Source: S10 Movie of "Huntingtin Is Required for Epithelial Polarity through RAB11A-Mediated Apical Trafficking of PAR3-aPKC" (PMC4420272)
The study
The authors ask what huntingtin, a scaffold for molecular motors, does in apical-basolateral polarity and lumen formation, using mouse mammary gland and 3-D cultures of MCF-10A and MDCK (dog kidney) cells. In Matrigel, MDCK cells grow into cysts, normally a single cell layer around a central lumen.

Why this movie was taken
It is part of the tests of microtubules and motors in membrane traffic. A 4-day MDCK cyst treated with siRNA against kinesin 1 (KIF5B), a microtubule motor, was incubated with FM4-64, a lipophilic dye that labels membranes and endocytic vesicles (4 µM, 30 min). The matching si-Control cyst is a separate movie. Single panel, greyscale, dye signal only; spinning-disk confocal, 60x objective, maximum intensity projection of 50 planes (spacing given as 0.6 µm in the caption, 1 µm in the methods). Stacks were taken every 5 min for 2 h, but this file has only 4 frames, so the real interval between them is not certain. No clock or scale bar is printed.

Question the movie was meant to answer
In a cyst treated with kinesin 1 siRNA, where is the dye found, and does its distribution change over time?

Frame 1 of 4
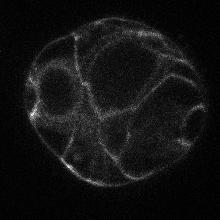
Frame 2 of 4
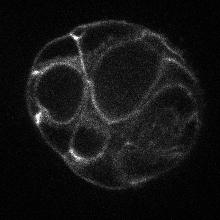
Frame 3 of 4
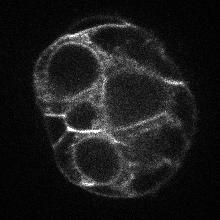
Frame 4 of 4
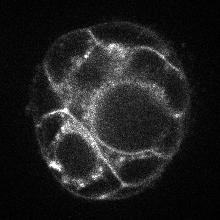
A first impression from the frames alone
Dye-rimmed compartments seem to lie inside the territory of single cells, not at a shared cell-cell interface. Seen: the left oval in frame 2 and the lower-left oval in frame 4 each lie wholly on one side of an intact lateral contact, with a band of dye-filled cytoplasm between contact and cavity. No contact is seen ending on the oval in frame 4, as would be expected if several cells shared a lumen. Known: epithelial cells that fail to deliver apical membrane to a common site can keep it in large intracellular apical vacuoles. Inference: the defect after KIF5B siRNA may be failed exocytosis or fusion of apical vacuoles with a shared surface, rather than the opening of several intercellular lumens. These alternatives imply different steps for the motor. In one plane, contacts reaching the cavity above or below would be missed.

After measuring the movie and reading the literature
Extra cavities look shared, not inside single cells
In one kinesin-depleted kidney-cell cyst, two of the three cavities said to lie inside single cells have a bright cell contact running to their wall, which fits ordinary extra lumens shared by cells better than giant vacuoles; the third cannot be judged.

The test that would settle this, a z-stack with junction, apical and DNA markers, cannot be run on a single-plane, dye-only movie of one cyst. What can be tested is the statement that no cell contact ends on the cavities.

A normal MDCK cyst gives the ruler. In the si-Control and nocodazole movies each cell has a dark basal body, probably the nucleus, then dye-filled cytoplasm beneath the apical surface. Neighbours are divided by a short bright lateral contact between outer wall and one central lumen.

The first reader correctly saw dye-rimmed ovals on one side of an unbroken contact, separated from it by stained cytoplasm. This shows only that cells across that contact do not share the cavity in this plane. The outer side was overlooked. A scan of every angle, without placement by eye, finds a contact-like bridge to the outer wall on 2 of the 3 named compartments: frame 2 left (2.33 times its flanks) and frame 4 lower-left (3.00). The frame 3 upper-left compartment has none in the 55 of 120 angles that could be scored.

Several results went against me. The scan found bridges in only 3 of 7 oval views in this movie. It missed both bridges that I see on the left oval in frame 1, and one of two in frame 2. The stronger ratios for segments placed by eye (2.1-3.5, against 0.5-1.2 at null positions) are partly circular, since I chose bright places. Three cells around the left oval is therefore a visual reading; two is what the scan supports. The scan also misses many contacts in controls, so its negatives carry little weight.

Size argues against vacuoles. The frame 2 oval is 42 by 49 pixels inside, roughly 12 by 14 µm by eye from the figure's bar, against 1-2 µm for VAC-like vacuoles in early MDCK cysts (PMC13547361).

The paper prints these frames at 30-120 min in Fig 5J and plots fewer single-lumen cysts in Fig 5K. Its stained cysts after long nocodazole or huntingtin loss show large cavities ringed by several nuclei. S4-S6 Figs show no kinesin 1 siRNA cyst. I found no count of cells per cavity.

The best-supported reading for the frame 2 and frame 4 ovals is the known one, lumens shared by cells, about 80% likely. Giant vacuoles are not supported; frame 3 stays open. The motor's step, exocytosis or otherwise, is untested.

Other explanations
1. Intracellular apical vacuoles from failed exocytosis: about 10%, carried mainly by the frame 3 upper-left compartment. For: full dye-rich rim, no bridge in 55 scorable angles of 120. Against: bridges on 2 of 3 named ovals; about ten times the VAC size.
2. Section plane hides the contacts of apparently isolated cavities: not separate from the best explanation, and likely for frame 3. The scan misses many control contacts too. The frame 3 cavity could be the frame 2 oval after rotation (inference, not tracked).
3. Ovals are nuclei excluding dye: about 5%. Against: separate dark basal bodies around them and sharp rims; brightness does not separate them.
4. Bridges are bright folds or vesicle clusters and not contacts: about 5%; the frame 4 bridge is a thick blob, so this applies most there.
5. Dye or display artefact: under 2%; the same pattern is clear in controls.

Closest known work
Nearest, opened in part: PMC4420272 (source). Same cyst; extra lumens after kinesin 1 siRNA are already plotted. It does not ask whether each cavity is intra- or intercellular. What is left as new: only that unanswered question, for one cavity.
PMC13547361 (opened, passages): MDCK vacuolar apical compartments fuse at the apical initiation site; VAC-like vacuoles 1-2 µm at about 20 h; PatJ loss blocks VAC exocytosis and gives multi-lumen cysts. Same failed-exocytosis idea, different gene, smaller vacuoles, earlier cysts.
PMC3399788 (opened, passages): Pak1 in MDCK polarity; no vacuole result in passages searched.
Abstract only: PMC4822036 (Rab35, MDCK lumen positioning), PMC3641035 (Kif3a, a different kinesin, MDCK lumens), PMC4401754 (Kif5b expression in mouse kidney).
Five searches showed no other KIF5B MDCK study of intracellular lumens.

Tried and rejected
First automatic gap profile recovered control contacts but left out some angles around KIF5B ovals through a radius limit. Eye-placed segments look strong but are partly circular, so an every-angle scan was added; it supports one bridge on 2 of 3 named ovals and weakens my earlier claim of three measured territories. Interior brightness does not tell lumen from nucleus. No cavity was tracked through the four frames because the cyst rotates.

